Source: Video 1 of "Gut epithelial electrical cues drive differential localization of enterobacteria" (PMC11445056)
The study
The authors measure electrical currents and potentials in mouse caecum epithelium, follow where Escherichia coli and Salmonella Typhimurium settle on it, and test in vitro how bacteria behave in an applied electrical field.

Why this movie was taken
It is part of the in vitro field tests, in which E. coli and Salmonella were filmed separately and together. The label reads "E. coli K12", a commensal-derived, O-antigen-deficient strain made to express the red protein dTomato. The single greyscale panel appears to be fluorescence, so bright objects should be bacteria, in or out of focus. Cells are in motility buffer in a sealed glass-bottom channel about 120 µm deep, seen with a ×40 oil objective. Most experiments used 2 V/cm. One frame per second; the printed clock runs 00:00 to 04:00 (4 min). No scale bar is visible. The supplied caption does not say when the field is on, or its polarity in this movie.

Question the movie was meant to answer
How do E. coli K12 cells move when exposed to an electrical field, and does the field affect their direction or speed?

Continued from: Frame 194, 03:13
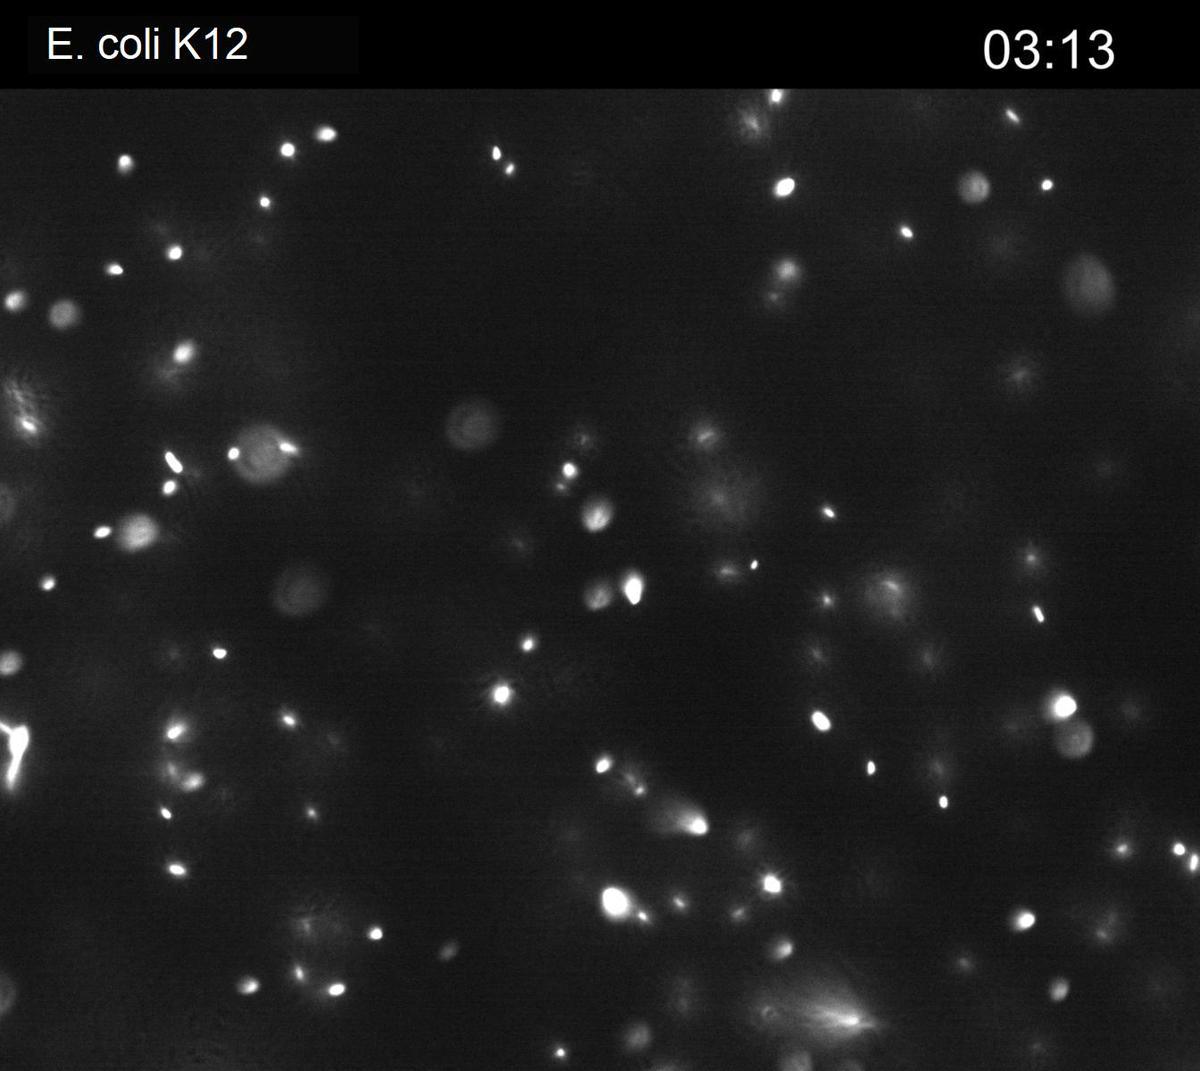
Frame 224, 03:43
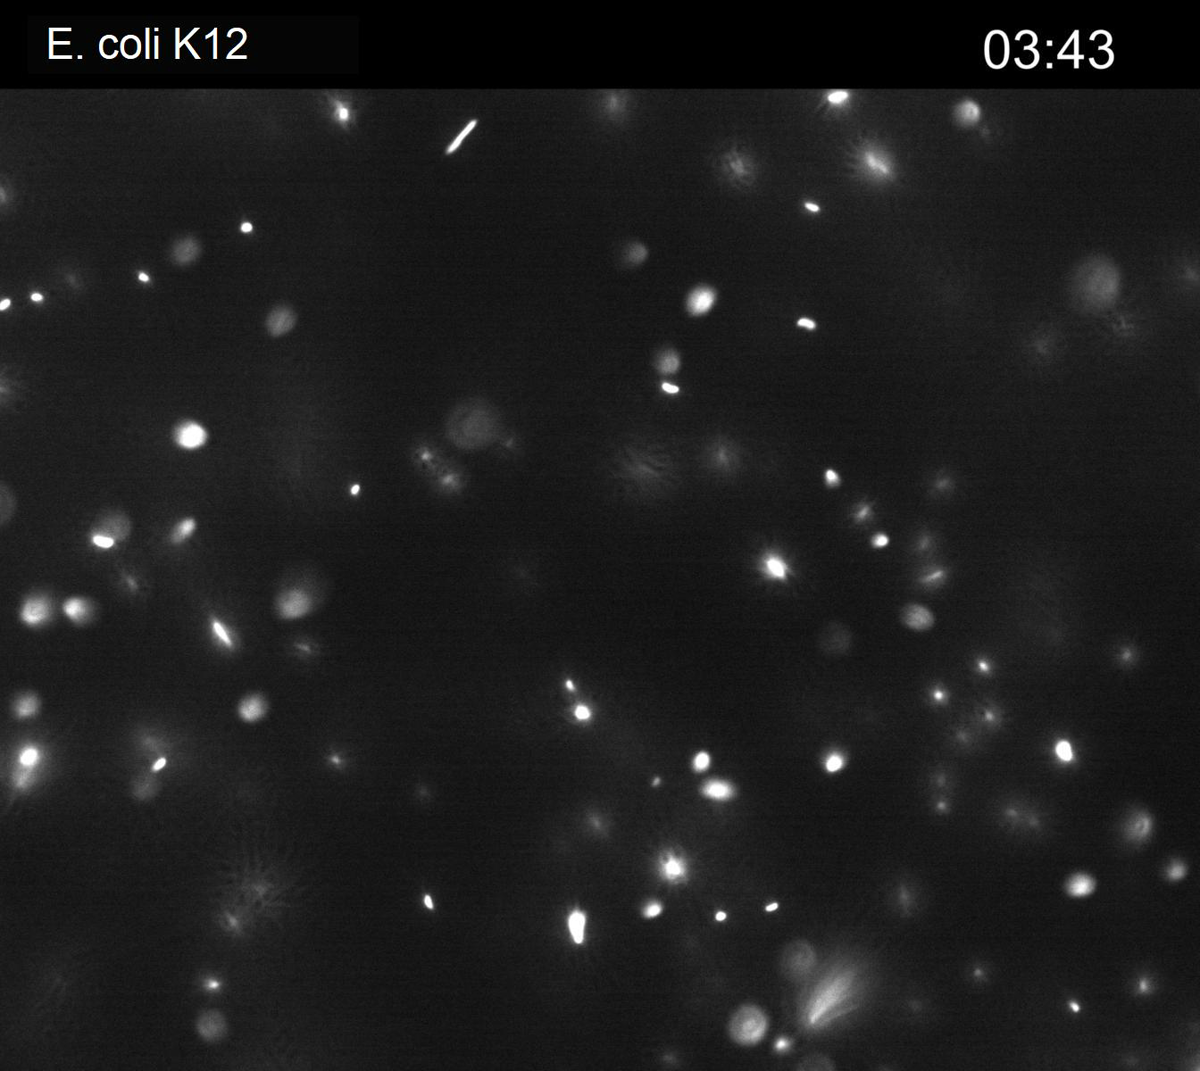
The K12 population stays in undirected jiggling for a further 30 s with no polarity arrow, so the field appears to leave no lasting heading or speed. Free cells shift by only a few body lengths in mixed directions, and their spread over time matches that before the field, which fits diffusion. Very few bright cells jump farther than about one body length in a second, so fast runs must be rare.

One central rod shows movement in depth without transport. It swells into a broad disc by 03:23, then sharpens again by 03:43, after little sideways travel. Depth alone therefore does not carry cells along; with the field off, the speed differences seen earlier have no driving flow.

The huge body pivots nearly in place from 03:18, swinging through roughly a right angle. That is a lot for Brownian rotation of something so large, so a tilt in depth, gentle residual flow or weak flagellar activity may contribute.

The disc that attached at 02:12, on the former negative side, sharpens and has left its place by 03:17. It was probably held on glass for about a minute and came off with no field acting, so attachment is reversible on its own. Four other discs have stayed fixed throughout the movie so far.

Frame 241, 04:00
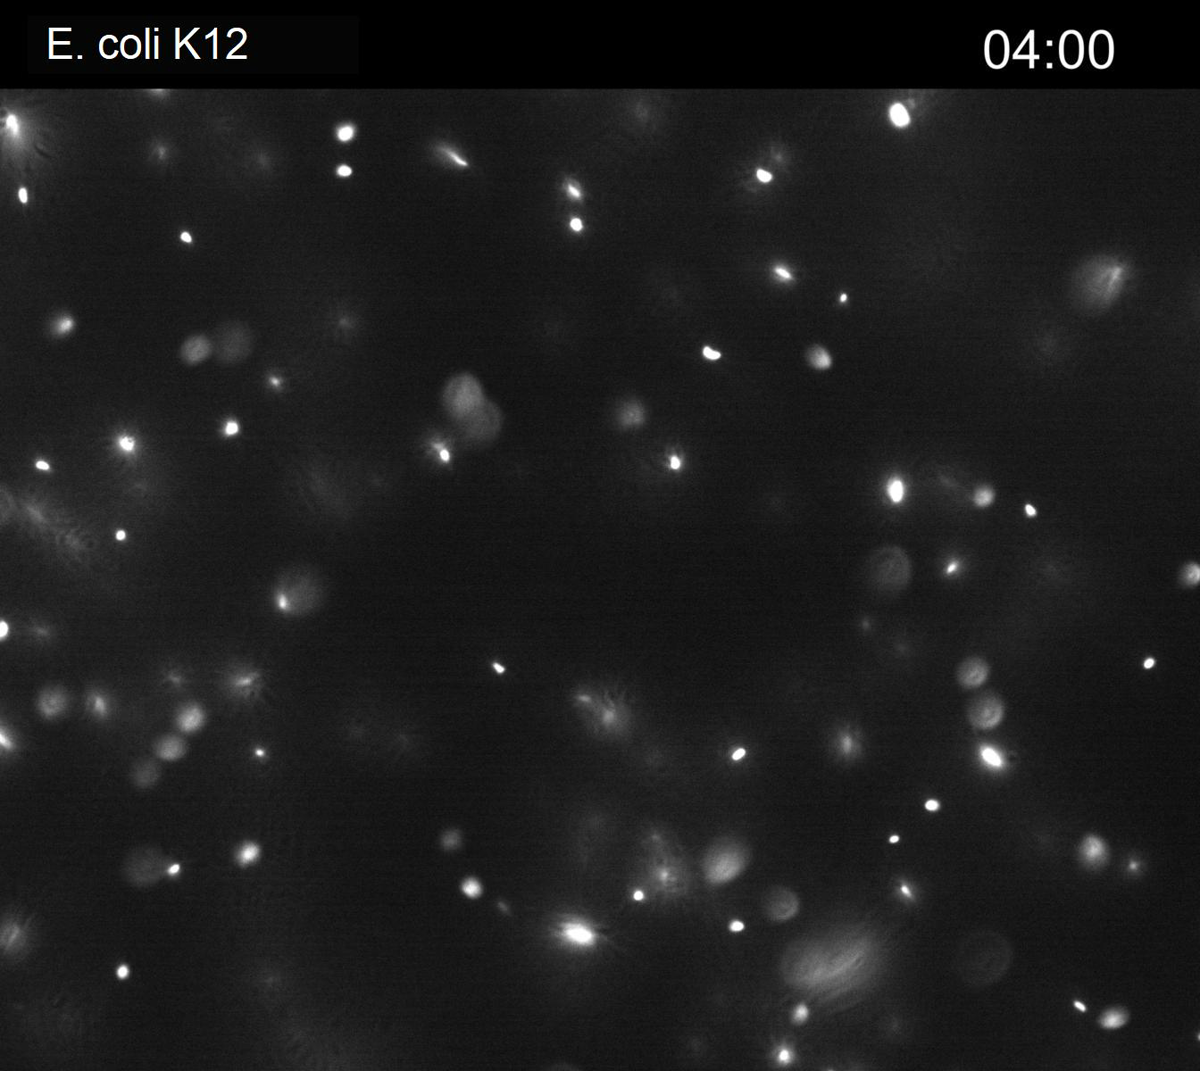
The K12 population ends as it began, jiggling with no shared direction and no polarity arrow, nearly a minute after transport stopped. The filament near the top shows this well: it turns through a wide angle by 03:57 while its middle hardly travels, as Brownian rotation of a short filament would allow. A touching pair in the lower middle separates between 03:49 and 03:52, one cell sharpening as the other swells into a disc, so it was probably a chance encounter, not a division.

One bright rod, apparently the same cell throughout, moves about six body lengths across and up the field. That is rather far for diffusion, so weak swimming in a few cells remains possible, but it is still much slower than the driven transport.

Overall, the field set both direction and speed, reversibly. Passive electrophoresis explains this best, with electro-osmotic flow probably modifying it near glass. Bulk flow alone is unlikely: in companion movies, beads creep toward the negative electrode at under a tenth of this pace, and in a mixed suspension at 2 V/cm Salmonella move toward the negative electrode while E. coli move toward the positive one. Non-motile K12 cells would still be needed to exclude swimming.

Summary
E. coli K12 cells, made visible by dTomato, hang in a shallow, sealed channel where an applied field can pull on their surface charge and also drive fluid along the glass. From 00:00 to 01:06 the population jiggles with no common heading, much like Brownian motion. The polarity arrow appears at 01:01, and between 01:06 and 01:07 nearly all free cells start toward the positive electrode, reaching roughly two body lengths per second at once. They hold that pace without adapting. The arrow flips at 02:01; free cells turn between 02:02 and 02:03 and by 02:04 run at full speed toward the new positive electrode. The arrow disappears at 03:01 and transport ends within about a second, leaving undirected jiggling until 04:00.

Rods, filaments and probable clumps all travel, at varied orientations. Four discs, probably cells stuck to glass, stay fixed through both polarities. Passive electrophoresis, probably modified by electro-osmotic flow, explains this better than steered swimming.

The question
The movie clearly shows that the field affects both direction and net speed. K12 cells move toward the positive electrode, reverse when polarity reverses (02:02–02:04), and stop when the arrow goes (03:01–03:02). Speed is the same in both directions, about 5 to 6 µm/s if the scale of a companion movie applies.

The movie answers how they move only partly. Reversal of the whole population within about a second, no shared alignment, and filaments and clumps keeping pace favour passive transport. Companion movies argue against bulk flow as the main cause: beads creep toward the negative electrode at under a tenth of this pace, and in a mixed suspension at 2 V/cm Salmonella and E. coli move in opposite directions. A contribution from weak swimming cannot be excluded here. Motion lags the arrow by about five seconds at onset, one to two at reversal and under one at the end, so the lag is probably one of switching or labelling. Field strength is not shown in this movie.

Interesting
1. Cells slow sharply as they blur into discs and speed up as they sharpen (01:24, 02:12–02:17, 02:20–02:29), with exceptions. Cells blurred on the other side of focus are only about a tenth faster than sharp ones. This could be electro-osmotic shear close to glass, so measured speeds may not be the cells' own mobility. I am fairly confident of the slowing, less so of its cause. Speed could be profiled through the full depth, with neutral beads and with coated glass that suppresses electro-osmosis.

2. These cells show little sustained swimming with the field off: only about one bright cell in a hundred lacks a neighbour within roughly a body length one second later. Steering by flagella may therefore hardly have been tested. I am fairly confident. High-speed tracking, flagellar staining, and comparison with flagella-less and paralysed-motor mutants would help.

3. Contact with glass is reversible and may respond to the field. Free cells become fixed discs (02:11–02:12, 02:29), and held cells come loose after a minute or less with the field on (about 03:00) or off (by 03:17). One cell held since 00:00 breaks away as transport begins (01:07), and one held since 01:09 as polarity reverses (02:03). Reversibility is fairly clear; a role for the field rests on two cells. Residence times could be compared between K12 and an O-antigen-restored strain, with steady, reversing and no field.

